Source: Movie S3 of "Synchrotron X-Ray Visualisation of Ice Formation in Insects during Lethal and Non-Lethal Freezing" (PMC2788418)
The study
The authors cool intact, living fly larvae in a synchrotron X-ray beam and film them as their body water freezes, comparing larvae of types that can survive internal freezing (diapausing Chymomyza amoena) with types that cannot (non-diapausing C. amoena and Drosophila melanogaster).

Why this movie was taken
It is the example of a non-diapausing third-instar C. amoena larva freezing at a relatively high sub-zero temperature (−3.7°C). The larva hung from a thermocouple in an air-filled chamber cooled from 0°C at 0.5°C per min. Left: 2D phase-contrast X-ray image, a projection through the whole body, without stain; air-filled tracheae are clearly visible, and occasional darker structures may be Malpighian tubules or developing salivary glands. Right: subtraction of consecutive frames, where white marks pixels that changed, through ice formation or movement. Images were captured at 3.3 Hz (about 0.3 s apart); playback is about 3× normal speed. No clock or scale bar is printed in the frames.

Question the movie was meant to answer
What changes can be seen inside the larva and in its outline as it freezes, where, and over what time?

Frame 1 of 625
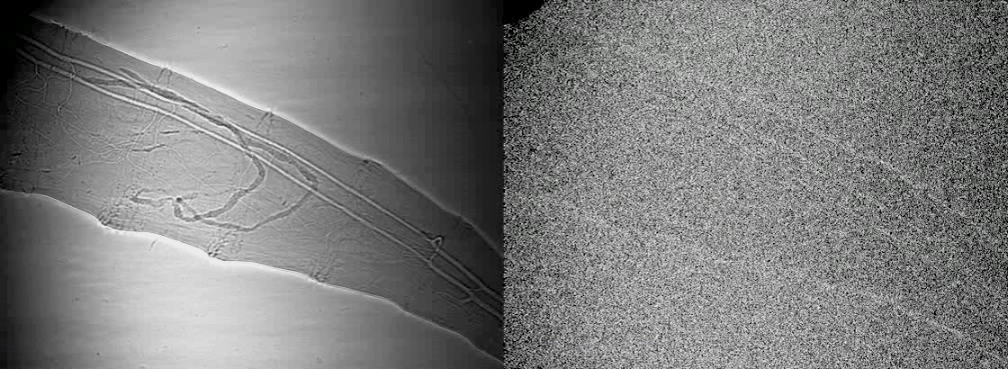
The larva is still liquid inside: hemolymph bathes its gut, muscles and fat body in one open cavity, enclosed by a flexible cuticle. Two air-filled dorsal tracheal trunks run lengthwise and branch finely to carry oxygen to the tissues. Their position close to one flank suggests a roughly side-on view. X-ray phase contrast picks out boundaries where density changes, so air against tissue is crisp while the watery soft organs largely blend together. The darker looping tubes are probably Malpighian tubules, which secrete urine from hemolymph.

The experiment asks how freezing proceeds through this body. Body water can remain supercooled below its melting point until a nucleator or outside ice seeds a crystal. In other insects, ice commonly grows first in the hemolymph, excludes solutes and draws water from cells; ice inside cells is usually more damaging. This non-diapausing larva lacks the freeze tolerance of diapausing ones.

At present there is no sign of ice. The tracheae are continuous, the tubes distinct, and the outline gently scalloped by segments. The difference image is mostly noise, with faint lines along body edges and tracheae, which fits a slight shift of the body, passive or muscular, rather than a freezing front. The frame alone cannot tell whether the fluid is already supercooled.

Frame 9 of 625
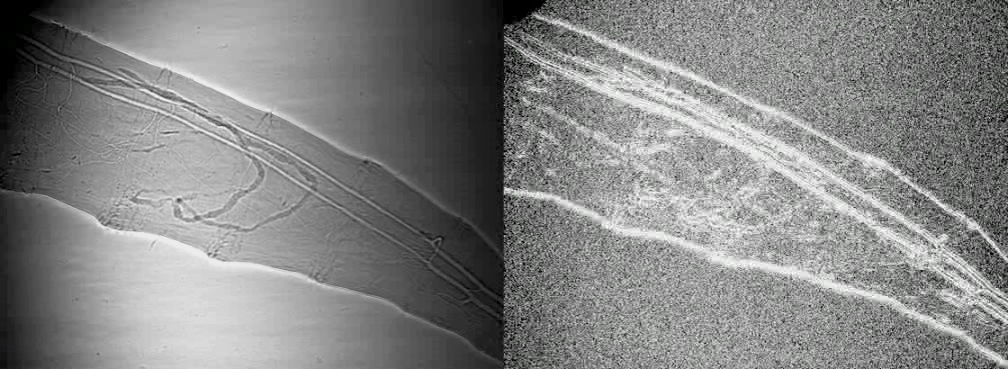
The larva has just shifted slightly as a whole, and nothing shows that its fluid has begun to freeze. After an almost still start, an abrupt small displacement makes both cuticle edges, the two tracheal trunks and, more weakly, the fine tracheal branches and tubules light up together in the difference image. The surrounding air stays at noise level, so the body moved.

Ice growing through hemolymph should add new change between these organs, probably as a spreading front or texture. Instead, the change follows boundaries that already existed, while the direct view keeps its open tracheae, distinct tubules and unchanged segmental outline.

The cause is uncertain. A brief body-wall muscle contraction is possible in a chilled larva, but the lack of visible segment shortening also fits a passive swing on the thermocouple. Freezing that began outside the view could push this region too, a guess that only later ice or swelling here could support.

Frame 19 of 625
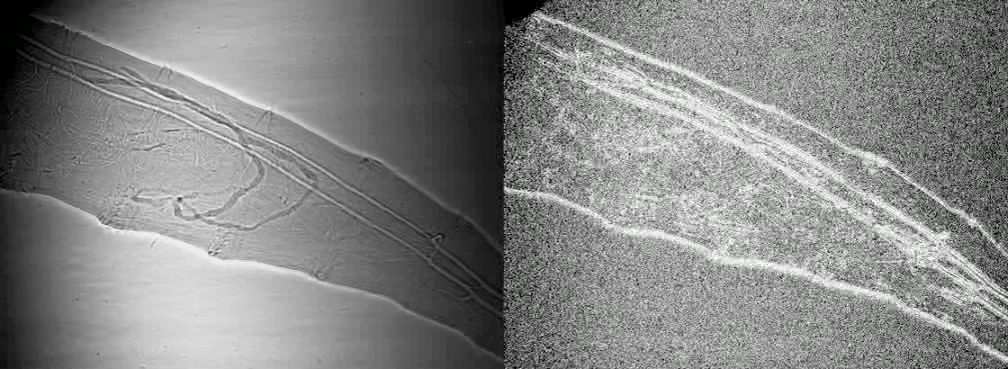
The larva is probably beginning to freeze during these 3 s, starting in the half with the fine tracheal web. After near-stillness, at about 3.6 s, a local change ran through the tracheal branches and beside the dorsal trunks while the cuticle was almost still. A passive swing would move the cuticle too, so something acted inside first: the first ice pushing on soft organs, or a gut or other visceral contraction tugging the tracheae.

Within the next second coarse speckle filled that end of the body, while the region beyond the tubule loops mainly changed along existing edges. The whole body then began to bend, the end beyond the loops moving toward the trunk side, opposite to the earlier small shift.

In the direct view faint new lines start to appear between the tracheal branches, so hemolymph ice is now a better explanation than muscle alone. Motion still contributes to the speckle, and only texture that stays would settle it. The tracheae remain air-filled and the tubules keep their loops.

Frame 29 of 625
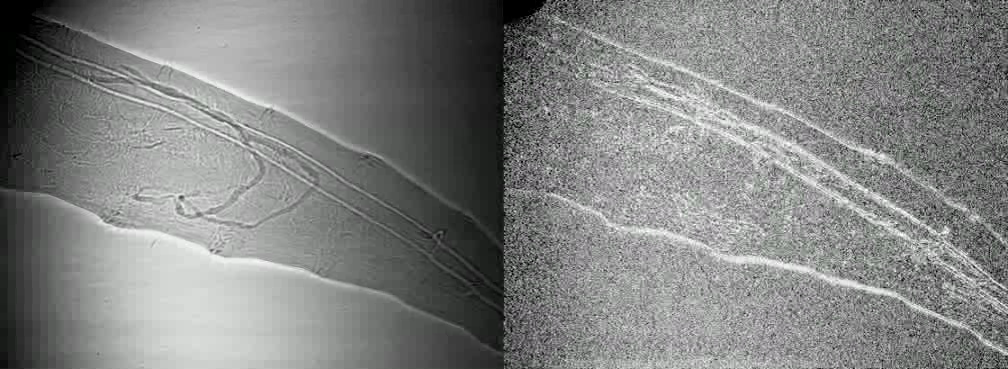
The larva keeps bending in one direction, and faint new texture is now present inside it, so hemolymph ice is probably growing. Over about 3 s the end beyond the tubule loops moves steadily toward the trunk side, reaching a displacement of roughly 5% of the body width. The half with the fine tracheal web moves less than half as far. A twitch or a swing on the thermocouple should relax or reverse, whereas this movement only accumulates, as expected if ice expanding unevenly pushes the body wall and organs.

Diffuse change among the hemolymph, tracheae and tubules peaks near the start and then fades as the bending slows. Much of it therefore comes from organs sliding, but not all: fine lines around the tracheal branches that were absent at the start remain in the direct view.

Sustained muscle contraction could also bend the body, though it would not by itself leave such lines. The trunks stay air-filled, the tubules keep their loops, and the body has not measurably widened.

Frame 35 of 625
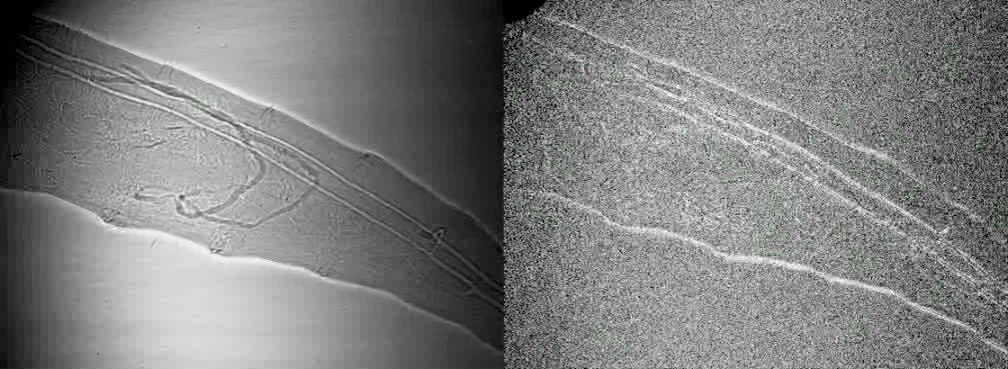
The larva is still bending, more slowly, and faint texture remains between its tracheal branches. Over about 2 s the end beyond the tubule loops moves another 1% or so of the body width in the same direction, so the strong signal on both cuticle edges reports continued bending rather than a sway returning to rest.

Patchy change flickers around the tubule loops and where fine branches leave the dorsal trunks, then weakens. Soft organs are therefore sliding less. This quietening does not show that the hemolymph is still liquid: crystals that thicken gradually add too little between consecutive frames to stand out, and the fine lines that appeared in the last few seconds have not gone.

Slow ice growth pushing on the body fits both the one-way bend and the lasting lines. A sustained muscle contraction could add to the bend. The trunks stay open and the tubules keep their loops.

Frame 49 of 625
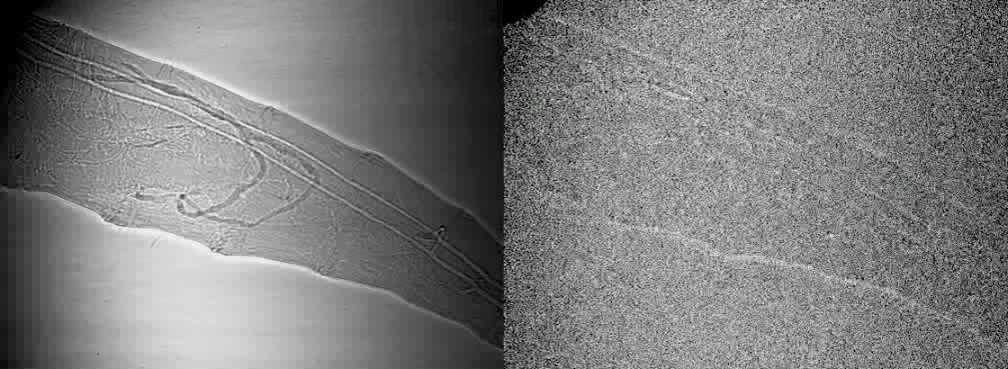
The larva's bending slows over about 4 s, but ice is probably spreading inside it. Fine grain and short lines now fill the spaces between the tracheal branches, and a weaker grain shows beyond the tubule loops, where both areas were smooth at the start. The air outside does not gain matching texture, so this is a change in the tissue or hemolymph rather than image compression.

Frame-to-frame change along the trunks and cuticle falls to near noise at the same time. Gradual crystal growth can hide from subtraction of consecutive frames and still accumulate, so a quiet difference image is not evidence of liquid hemolymph.

The end beyond the loops has now moved about 7% of the body width toward the trunk side and has not come back. This fits pressure from ice better than a damped sway or a relaxed twitch. The tracheae remain air-filled, and body width is unchanged within error.

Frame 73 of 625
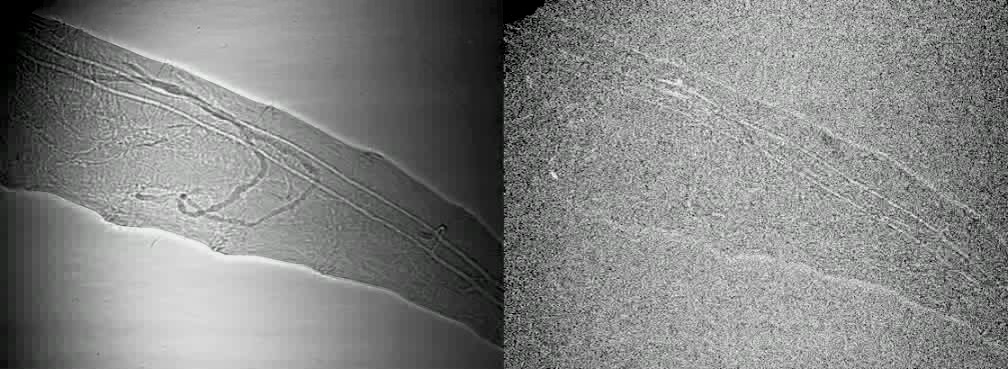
The larva's interior continues to freeze, both as a slowly deepening grain and as the first clear local flashes. Over about 7 s the grain becomes plainly stronger around the tracheal web and beyond the tubule loops, while the region inside the loops stays smoother. Ice is therefore developing unevenly through the hemolymph space.

Short, compact changes appear among the fine tracheal branches, near the flank and beside the trunks. The brightest is a two-lobed streak beside the trunks beyond the loops. All lie within the body and none in the air, so they probably mark cells or fluid pockets freezing abruptly rather than detector hits.

One site where the darker tube runs along the trunks keeps registering change, which could be the tube's edge being displaced by ice or a remaining visceral movement. Trunks and cuticle brighten again near the end, but the body shifts only slightly and in the same direction as before, so this is slow bending resuming rather than a new swing. The trunks remain air-filled.

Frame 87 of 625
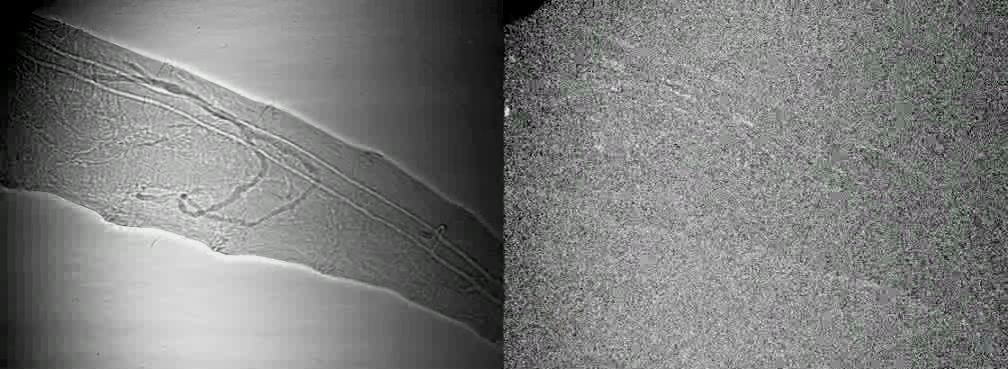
The larva is freezing at many small sites, mostly in the half with the tracheal web. Over about 4 s compact flashes appear near the trunks, among the fine branches and, less often, beyond the tubule loops, all of them inside the body. They are separate, with no single sweeping front, so they probably mark cells or small pockets of fluid solidifying one at a time.

The grain between the branches continues to deepen, which supports gradual hemolymph ice alongside these abrupt events. Fine tracheae are becoming harder to follow through it, although the trunks stay air-filled.

Change along trunks and cuticle is weaker, and the end beyond the loops creeps only a little further in its established direction, now displaced by about 9% of the body width. The site along the darker tube still gives short streaks. With ice forming around it, the tube is probably being pushed, though gut, tubule or dorsal vessel muscle could still be moving; no rhythm can be read from these frames.

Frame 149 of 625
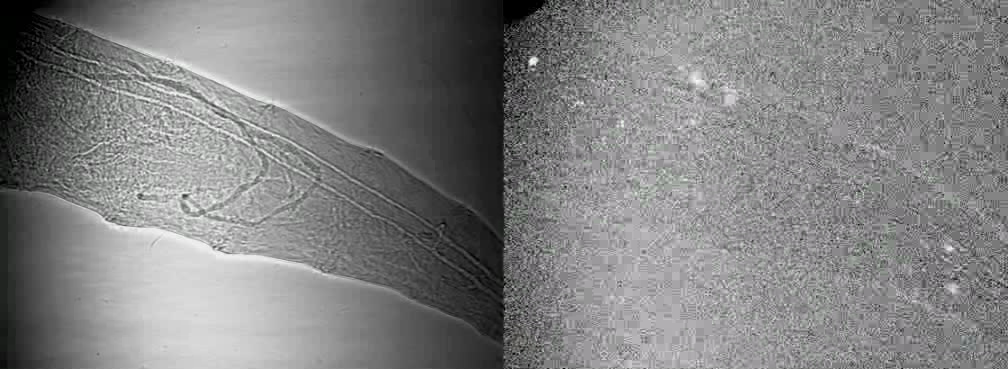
The larva's internal ice is now extensive, built by gradual coarsening and by scattered abrupt events. Over about 19 s the grain deepens most in the half with the tracheal web, where the fine branches and short dark bars become hard to see. It reaches the area inside the tubule loops later, so freezing progresses unevenly along the body without a sharp front.

Compact flashes come several times a second, beside the trunks, among the branches, near the tubule end and further along the body. They stay within the body outline, which rules out most detector hits. One is a curved line at the edge of view, so some freezing compartments are long. The compact patches could be large fat body cells or hemolymph pockets; these images cannot separate them.

The deeper trunk beyond the loops has lost its straight course and now undulates slightly, while the other trunk stays straight. Ice growing unevenly around it probably displaces its flexible wall. It remains air-filled, and the slow bend is nearly complete.

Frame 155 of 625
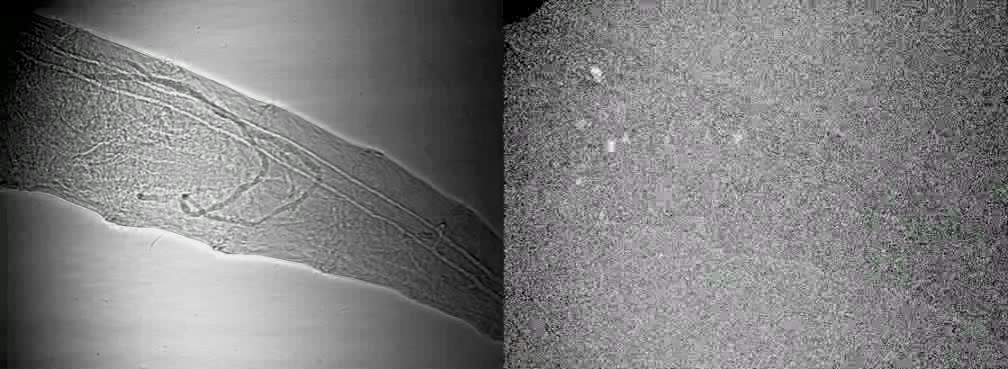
The larva is probably still freezing compartment by compartment, and this interval shows that not all of the compartments are small and compact. In about 2 s, flashes appear and vanish at scattered sites around the trunks and fine tracheal branches, mostly at new places, while the cuticle and trunks stay nearly still.

One flash near the dorsal trunks is followed within a frame by a neighbouring curved streak running from close to the trunk-side cuticle toward the trunks. The streak is gone by the end, as expected if a long compartment froze abruptly and then stopped changing. It could be a muscle fibre, a strip of fat body or a narrow hemolymph channel. The first flash may have seeded it, but they do not clearly touch, and the growth direction is unresolved. A muscle twitch is possible, though neither cuticle nor trunks visibly jerk with it.

The direct view shows no clear matching mark, so each change is subtle in projection. The trunks remain air-filled and the outline is not visibly swollen.

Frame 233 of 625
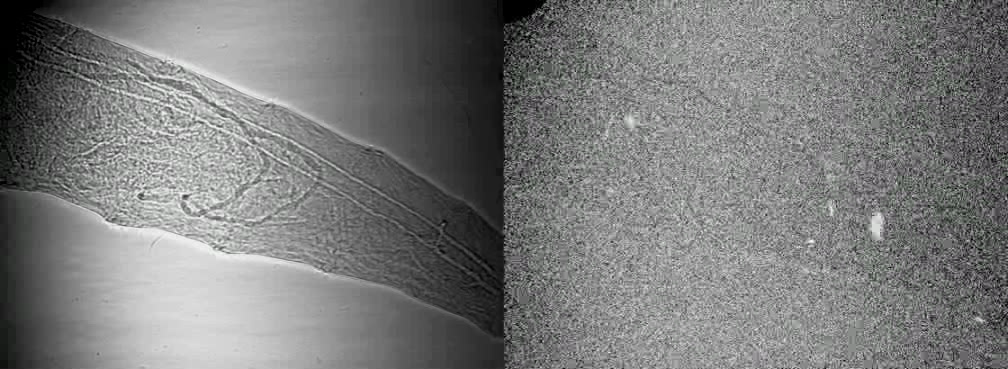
The larva's internal ice fills out over roughly 24 s, through many separate freezing events and a coarsening grain that now covers the region inside and beyond the tubule loops. Flashes are most frequent now, scattered from the tracheal web to the far end.

The largest comes about 8 s in: a broad patch just under the trunk-side cuticle beyond the loops, roughly a third of the body width there, present in one sampled frame. It is probably too large for a single fat body cell, so a fluid pocket or a group of cells freezing together is more likely. Later come an oblique streak beside the trunks, two-lobed patches nearer the opposite flank and an elongated one beside the deeper trunk. They are well apart, so nothing shows that one seeded another.

The loops and fine tracheae are now hard to trace, while the air shows no such texture. The rise in grain is slowing by the end. The body has become about 2% wider in projection, which fits water expanding as it freezes, though slight rotation could contribute. Trunks remain air-filled and cuticle barely moves, so muscle is a poor explanation.

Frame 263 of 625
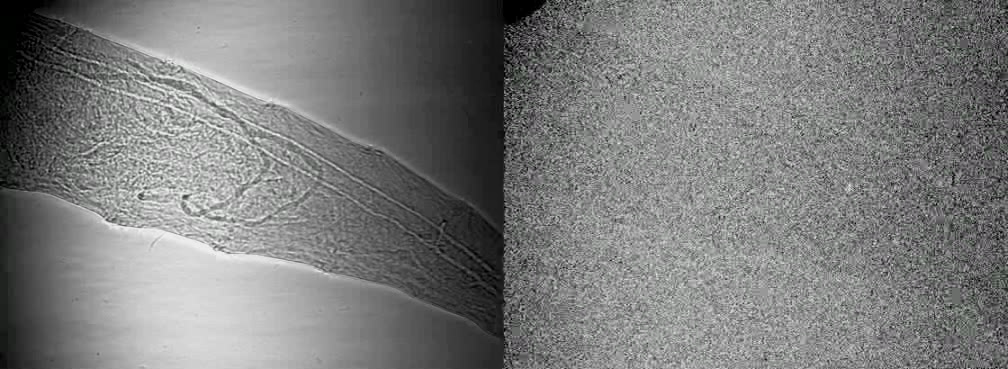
The larva is probably still freezing one compartment at a time, but more quietly by the end of these 9 s. The large patch beside the deeper trunk stops changing within about 1.5 s and does not reactivate, as expected of a cell or fluid pocket that freezes once. Smaller flashes follow at mostly new sites: first beyond the tubule loops, then also at the trunks, and later among the fine tracheae and around the loops. Their order jumps about the body, so no single front is visible.

Flashes come in bursts with near-silent gaps, less than half as often as before, and the last are faint spots close to the deeper trunk. The lull could mean fewer unfrozen compartments remain, or simply chance between independent freezing events; slow ice growth between cells could continue undetected. Cuticle and trunks stay still, again arguing against muscle contraction. The coarse interior texture persists without clearly increasing, the trunks remain air-filled, and the slight widening of the body has nearly stopped.

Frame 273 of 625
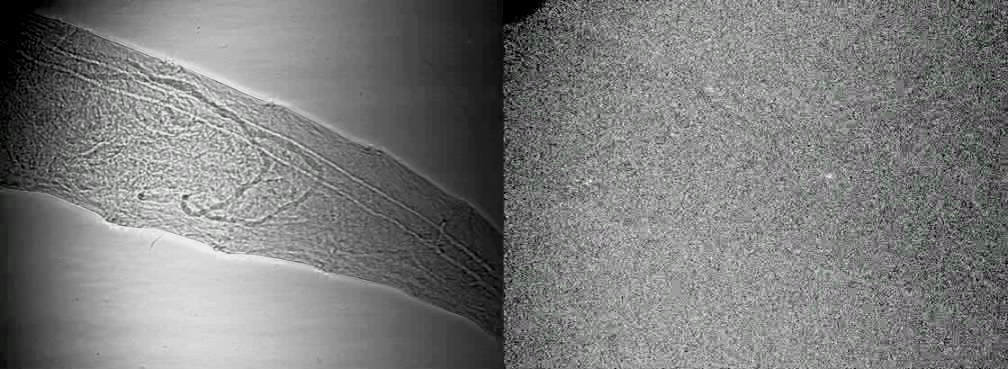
The larva's internal change stays sparse over these 3 s, so the lull continues without having stopped. The brightest spot comes early, among the fine tracheal branches. Fainter ones appear beside the trunks, between them and the trunk-side cuticle, near the opposite flank, and last beside the deeper trunk near the tubule loops. They fit a few more small compartments freezing, but none leaves a clear mark in the direct view.

Some sites stay active for about a second or more instead of flashing once. One lies along the darker tube beside the trunks, where I earlier suspected tissue movement. Repeated change there could be gut, tubule or vessel muscle still working, or slow ice growth shifting that tube's edge. This activity weakens my rule that each spot marks one abrupt freezing event, although compression may prolong weak signals.

A faint trace of the trunks and cuticle suggests only slight drift. The coarse texture, air-filled trunks and outline are unchanged.

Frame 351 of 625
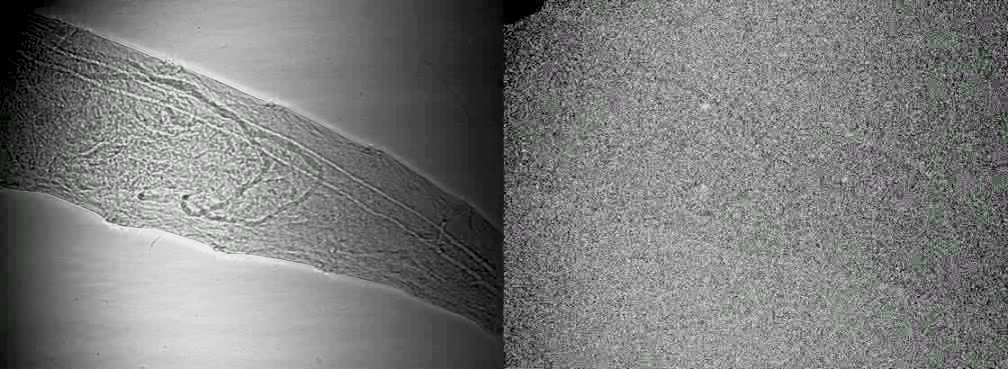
The larva's interior is much quieter over these 24 s or so, with isolated events in tissue that is probably mostly frozen. Two bright compact spots appear together near the tubule end and the fine tracheal branches about a third of the way through, and another just beyond the loops later. They leave no clear mark in the direct view and no front links them.

One site among the fine tracheal branches changes several times, at intervals of a few seconds, instead of flashing once. Freezing of a single pocket would not repeat. A pocket solidifying in steps, a crystal rearranging against a trachea, or a small mechanical slip would fit; the images do not choose between them.

The coarse grain gains very little. Ice excludes solutes, so the remaining fluid should be more concentrated and slower to freeze; that is known physics, not something seen here. The chamber would cool only about 0.2°C in this time at the set rate. The trunks stay air-filled and body width is nearly steady.

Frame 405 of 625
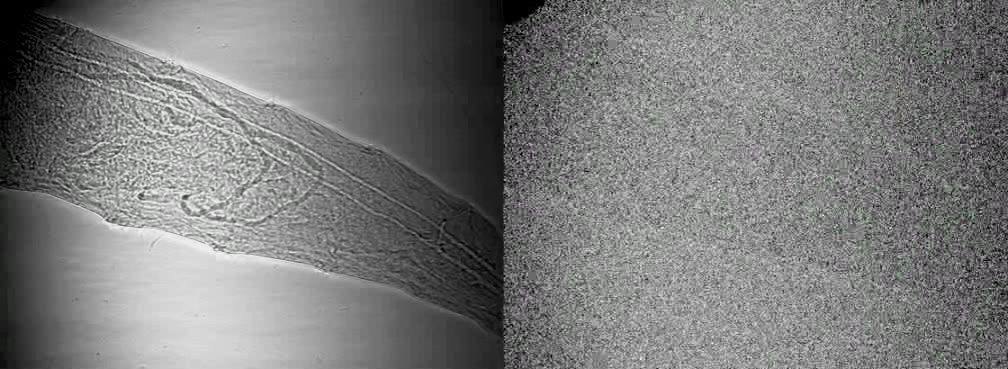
The larva's interior is almost static over these 16 s or so, except for one sudden jerk confined to the end beyond the tubule loops. About halfway through, at roughly 115 s, both trunks, both cuticle edges and the grain there register change together, while the half with the tracheal web stays still apart from a few small spots. The change is over in the next sampled frame, but that end keeps a small extra displacement in the direction of its earlier bend, about 0.3% of body width.

A bump to the whole larva would move everything, so part of the partly frozen body probably yielded against the rest. Stress released as ice shifts or cracks, or freezing just outside the view, could do this; a late muscle contraction is less likely but possible. No crack is visible.

Otherwise only a few separate spots appear beyond the loops and beside the deeper trunk, probably late compartments freezing. Activity along the darker tube is weak. The coarse grain persists without clearly increasing and the trunks stay air-filled.

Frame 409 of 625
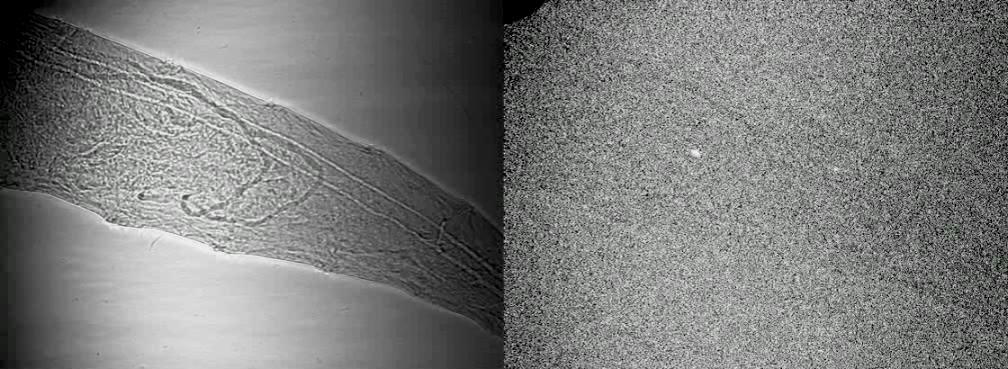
The larva still has at least a little unfrozen tissue or fluid inside, because one or two small compartments probably freeze near the end of this interval of about 1 s. After near-silence, a compact spot appears among the fine tracheal branches, between the deeper trunk and the hooked tubule end. A much weaker one appears at about the same moment further along the body, beside the trunk nearer the cuticle. They are well apart, with no change linking them, so nothing shows that one seeded the other. Neither leaves a clear mark in the direct view.

Faint lines also appear along the darker tube and trunks, which could be slight drift or visceral movement. However, the difference image sharpens everywhere at that moment, air included, so compression may have been hiding weak change, and quiet stretches may be less quiet than they look. The coarse grain, air-filled trunks and outline are unchanged, and the end beyond the loops does not jerk again.

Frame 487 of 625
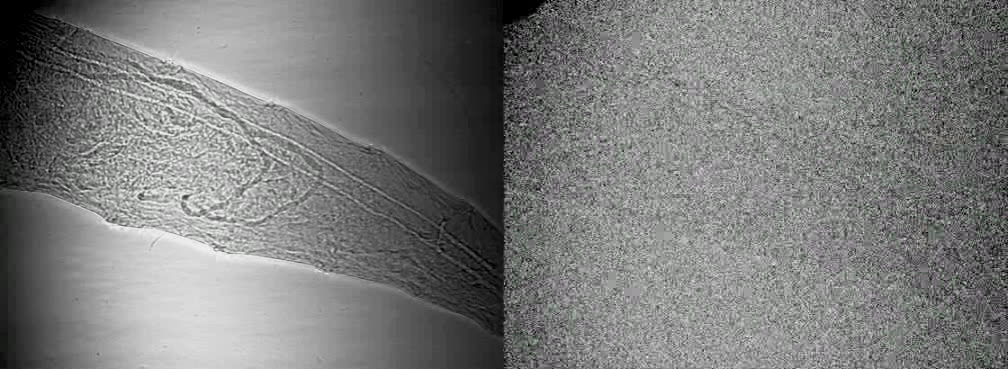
The larva's interior stays nearly static over these 24 s or so, but a few separate compartments probably still freeze, early and late. A spot appears just beyond the tubule loops, on the inner side of the deeper trunk. About 4 s later a brighter short streak appears inside the body at the edge of view, near the trunks. It lasts through more than one sampled frame, which makes a detector hit less likely. Toward the end two small spots appear at about the same moment, one beyond the loops and one at the edge of the tracheal web, then another in the web a few seconds later. Nothing links them.

The darker tube still gives a faint, recurring trace, alongside weak change on the opposite flank. Slight drift of the whole body would explain both, so this is weak evidence for a working gut, tubule or vessel.

The coarse grain persists unchanged, as lasting ice structure should. The trunks are air-filled, and the outline is stable with no visible rupture. Slow crystal growth could still go undetected.

